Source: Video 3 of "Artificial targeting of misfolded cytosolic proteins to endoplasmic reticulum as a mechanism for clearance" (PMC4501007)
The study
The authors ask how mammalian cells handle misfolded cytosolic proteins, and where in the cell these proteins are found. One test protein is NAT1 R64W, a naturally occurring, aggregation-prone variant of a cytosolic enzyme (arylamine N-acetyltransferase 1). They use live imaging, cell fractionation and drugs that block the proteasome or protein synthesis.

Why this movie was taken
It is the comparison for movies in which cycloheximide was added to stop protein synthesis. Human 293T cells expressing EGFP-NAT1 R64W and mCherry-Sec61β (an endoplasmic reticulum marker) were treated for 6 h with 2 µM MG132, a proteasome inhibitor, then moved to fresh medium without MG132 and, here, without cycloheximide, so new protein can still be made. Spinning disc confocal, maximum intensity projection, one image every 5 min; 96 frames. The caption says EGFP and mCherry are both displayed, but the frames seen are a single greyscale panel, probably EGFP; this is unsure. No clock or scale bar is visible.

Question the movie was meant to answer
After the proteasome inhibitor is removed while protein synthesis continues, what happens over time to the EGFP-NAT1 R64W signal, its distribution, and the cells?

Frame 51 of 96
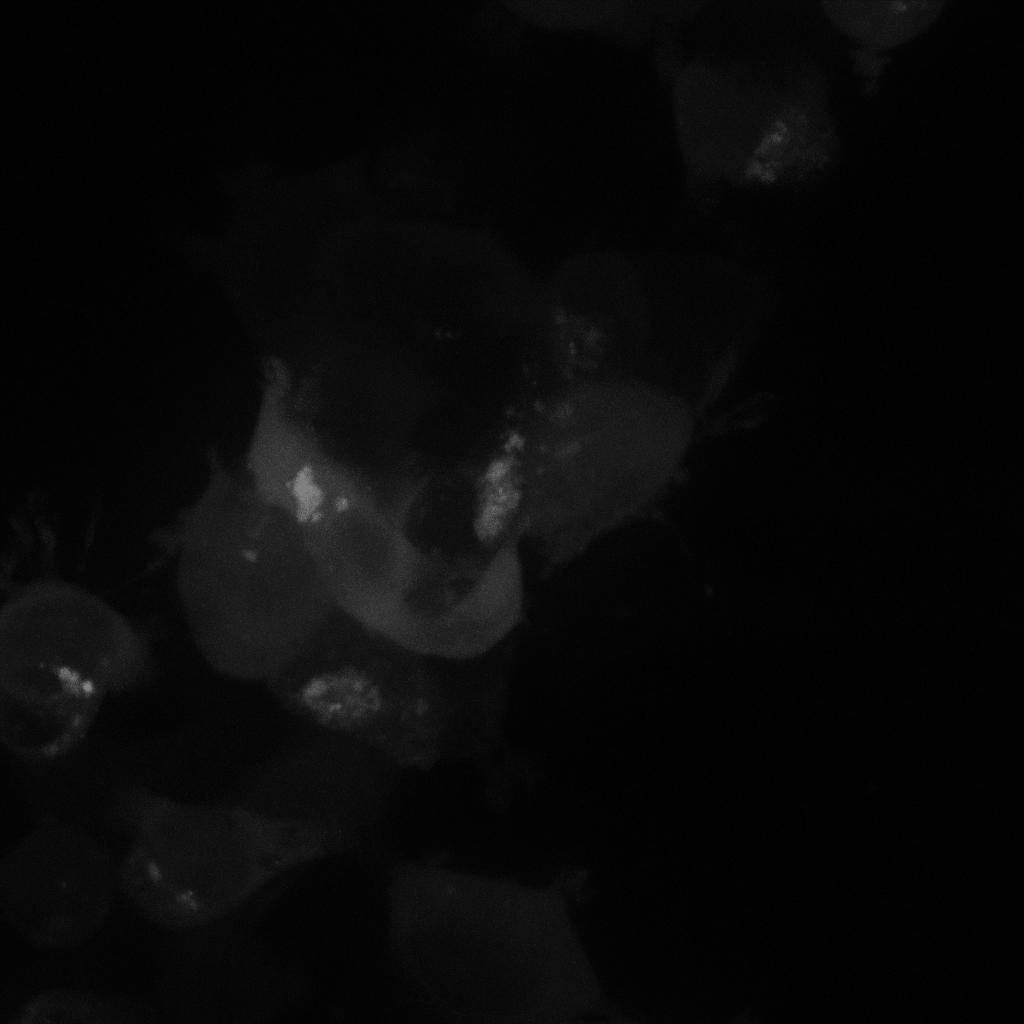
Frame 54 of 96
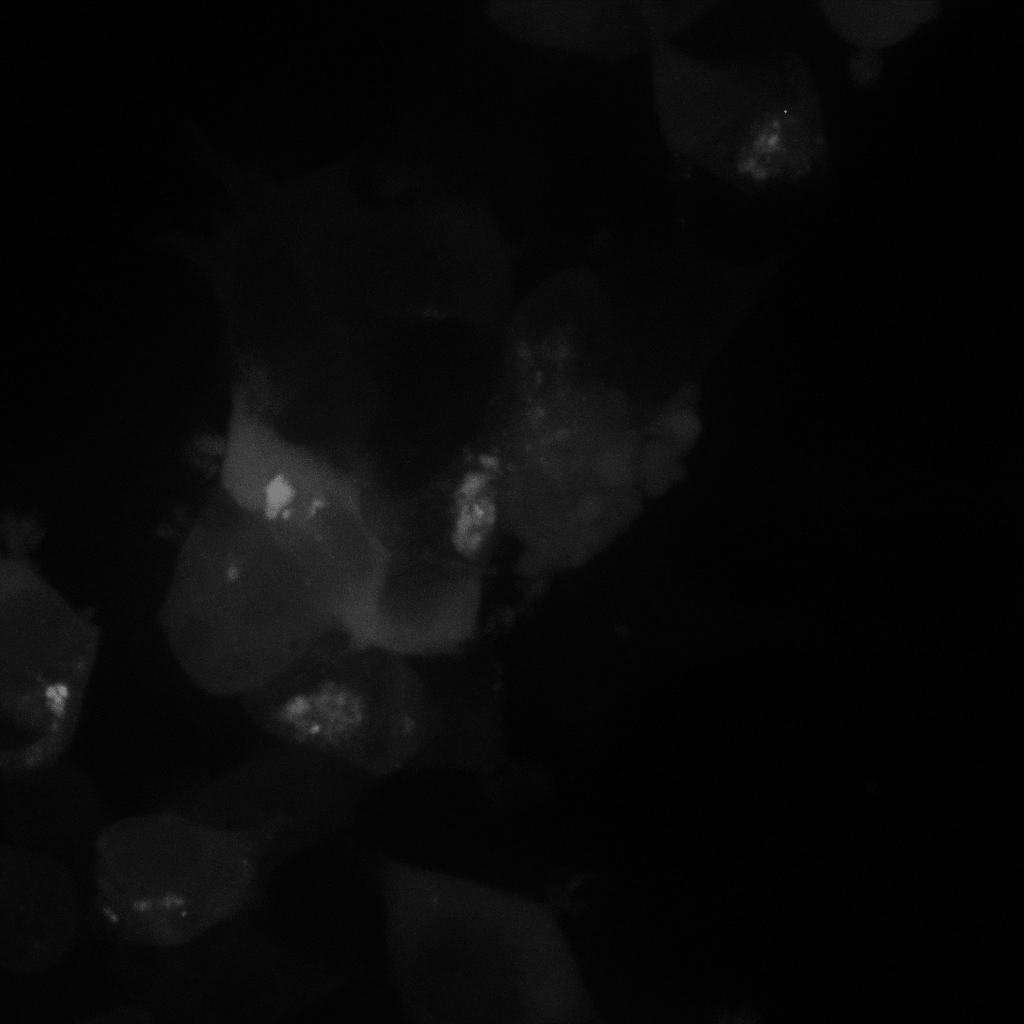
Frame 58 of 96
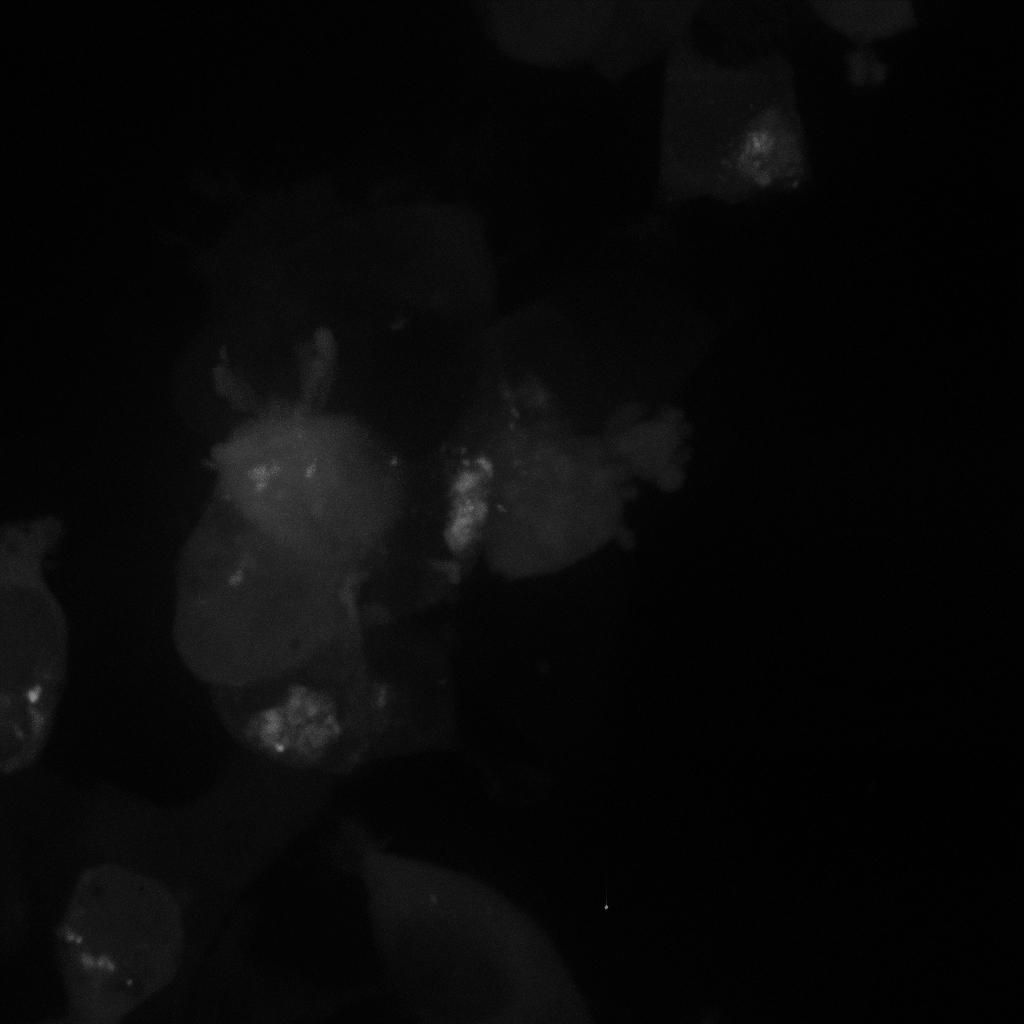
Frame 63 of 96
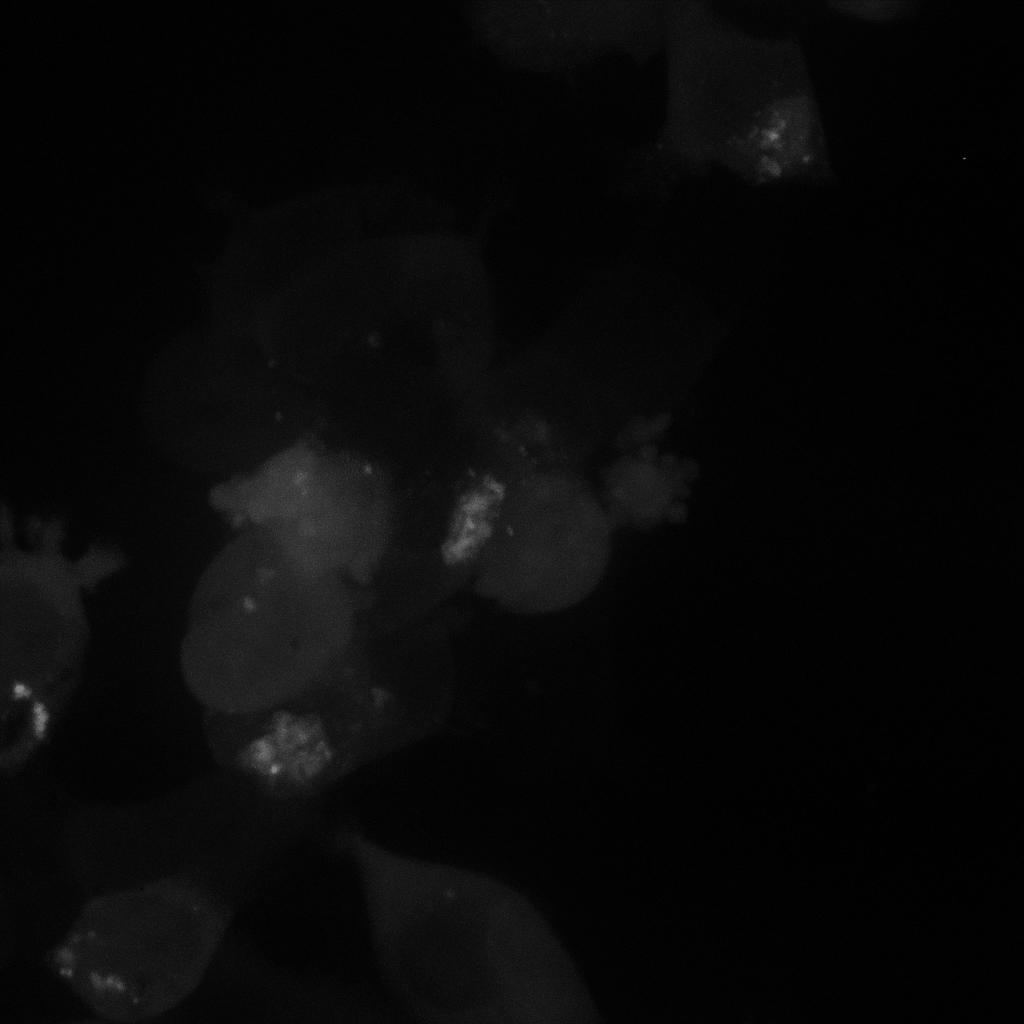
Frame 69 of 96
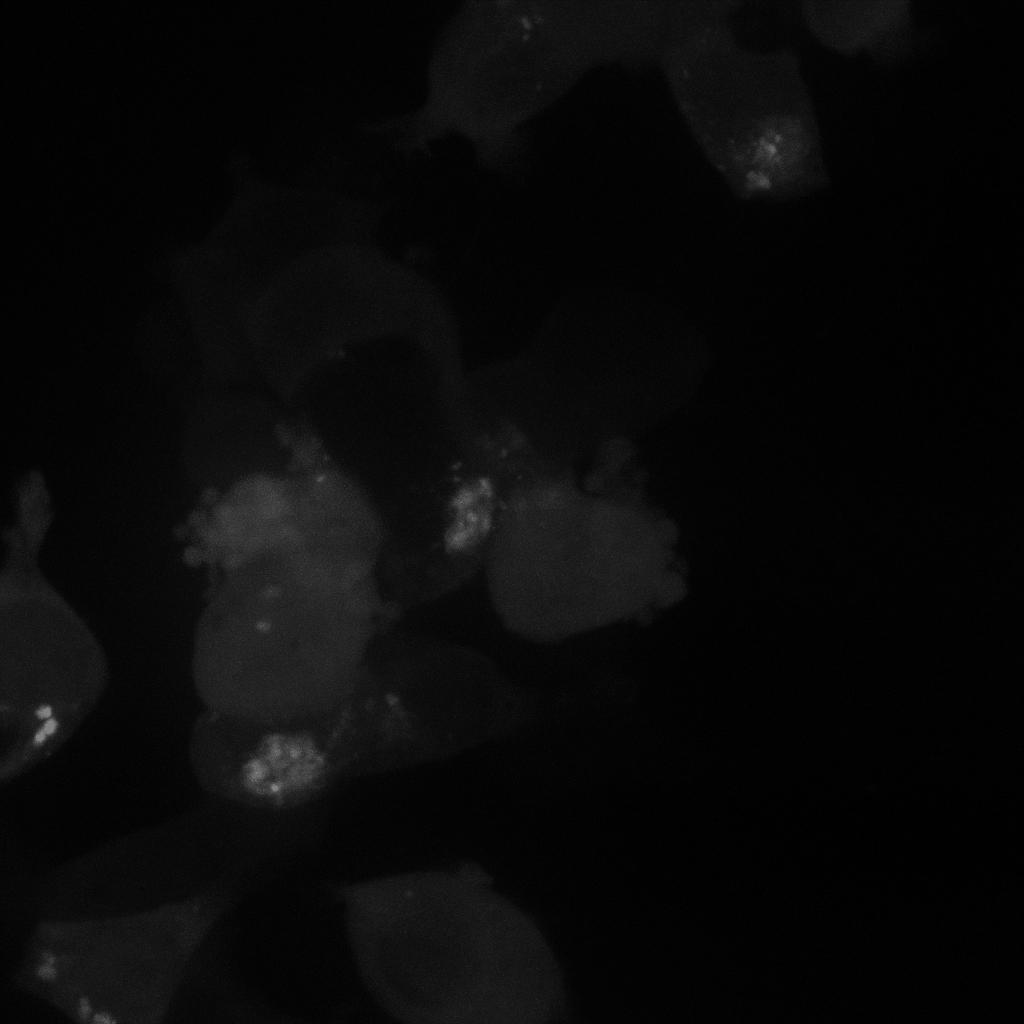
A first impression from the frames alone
Cells rich in soluble NAT1 R64W round up and bleb, while dim-haze cells with large deposits mostly stay spread. Seen: the cells that ball up, bleb or turn spherical are mainly those with bright diffuse haze. The cells with the large cluster and the column have little haze and stay spread and unblebbed, apart from one fan-shaped protrusion. The branched-deposit cell has both a big deposit and bright haze, and it rounds, so rounding seems to follow haze rather than deposit load. Established: in other misfolding systems, inclusion formation can go with better cell survival than a high diffuse load. Inference: the soluble pool, or the expression level behind it, may drive the surface stress, and depositing the protein may protect. Few cells are in view, and rounding itself thickens a cell and raises projected haze, so only haze measured before rounding counts.

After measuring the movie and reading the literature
Brightest cells round up; deposits gave no protection
In one movie, the three cells with the most diffuse misfolded protein all balled up or blebbed, but two dimmer cells did so too, one only briefly, and the rounding cells held neither more nor less deposited protein than the others, so there is no sign here that storing the protein in deposits protects a cell.

The tests that would settle this claim (EGFP alone, a death or chromatin marker, an expression marker, more fields) cannot be run on this movie. What follows is description from one field of 12-13 measurable cells.

After the proteasome inhibitor is removed with synthesis continuing, five cells round or bleb. One of them, the bottom-left cell, does so for a few frames and respreads. Measured before rounding, the three cells with the brightest diffuse NAT1 R64W (branched-deposit, spot, right-hand) are all among the five, and that top three survives moving the measuring spots. The other two, the bottom and bottom-left cells, were ordinary or dim, and on their own do not differ from unrounded cells. The left-edge cell later exceeds the right-hand cell's haze and does not become a sphere. So the observation is partly right; calling the bottom cell bright is hindsight.

The protective reading is not supported. Before rounding, the branched-deposit and right-hand cells held about 77k and 41k units of deposit signal, more than the 25k of the unrounded large-cluster cell. Deposit load does not separate rounding from unrounded cells (p=0.91-1.0), although ten objects cannot exclude an effect.

Deposits fade quickly as two cells round: 40k to 0.3k in the right-hand cell, 53k to 7k in the branched-deposit box, while neighbouring deposits do not drop. But two of four rounding cells with deposits keep them, and one spread cell loses and regains its deposit within about half an hour. Dispersal is therefore possible, not shown.

Rounding may have more than one cause. The bottom cell loses its nuclear shadow in one 5-min step and stays a smooth sphere for about an hour, as in mitotic entry, yet no division or clear metaphase plate is seen.

The best account, inferred, is dose: cells were transiently transfected, and strong expressers under treatment are more likely to fail. The paper reports accumulation and some death here without relating death to haze; Supplementary Figure 3 and Figure 4 do not plot it. The cycloheximide field shows no spheres but differs in drug and perhaps scaling. Published work differs on whether inclusions protect (PMC2944785) or accompany more death (PMC3873573). ER aggregates clear through mitosis (PMC12143881), while aggresomes can persist (PMC1750924). What is left as new is small: a ranking in one field.

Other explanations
1. Chance or shared neighbourhood, about 0.3. FOR: one field, five events, B, S and R are neighbours. AGAINST: all three brightest cells are among them, robust to ROI jitter.

2. Cell height: thick cells look brighter in projection and may be closer to rounding, about 0.15. FOR: no volume marker. AGAINST: B, S and R were already brightest at f24, over 2 h before R's rounding. Untested.

3. Mitotic rounding or failed mitosis for individual cells; about 0.4 for Bo, not exclusive with the others. FOR: Bo's nuclear shadow goes between f81 and f82 (CV 0.188 to 0.068), smooth sphere for about an hour. AGAINST: no division, no convincing metaphase plate, Bo leaves focus at f87-88; nuclear change not measurable in R.

4. Deposits protect (first reader), about 0.1. FOR: C and the column cell have deposits and do not round. AGAINST: B and R have large deposits and round; load does not separate groups, p=0.91-1.0; dim cells without large deposits (U, RD, E) also show no rounding.

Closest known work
Nearest: PMC4501007 (opened by passages, figures viewed): same movie; reports accumulation and some death. Left as new is only a descriptive ranking: 3 of the 3 brightest cells round.
PMC2944785 (opened by passages): cites single-cell polyQ work in which inclusions give short-term survival; other protein and cells.
PMC3873573 (opened by passages): Httex1 in Neuro2a, 50-75% death with inclusions against 15-30% without at 46 h, opposite to the protective premise.
PMC12143881 (opened by passages): ER reporter aggregates decrease gradually through mitosis, cleared at exit; here loss is quick, in 2 cells, no division.
PMC1750924 (opened by passages): aggresomes persist in mitosis and go to one daughter; BL and S also keep deposits while round, though their mitotic state is unknown.

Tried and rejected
Nuclear exclusion loss in R: ratio about 1 before and after, not measurable. Metaphase plate in Bo: only noise-level texture. Conservation of signal when deposits vanish: R box total 504k, 562k, 510k at f48-50 and B box total falls 1.70M to 1.37M (f57-60), so release into haze is not established. S and C boxes in a check overlap neighbours and are not used for S. Transfer of R's granules into the column: column stays 53-56k while R loses 40k, so not supported. Search for deposit loss at cell death: no close match in one search.

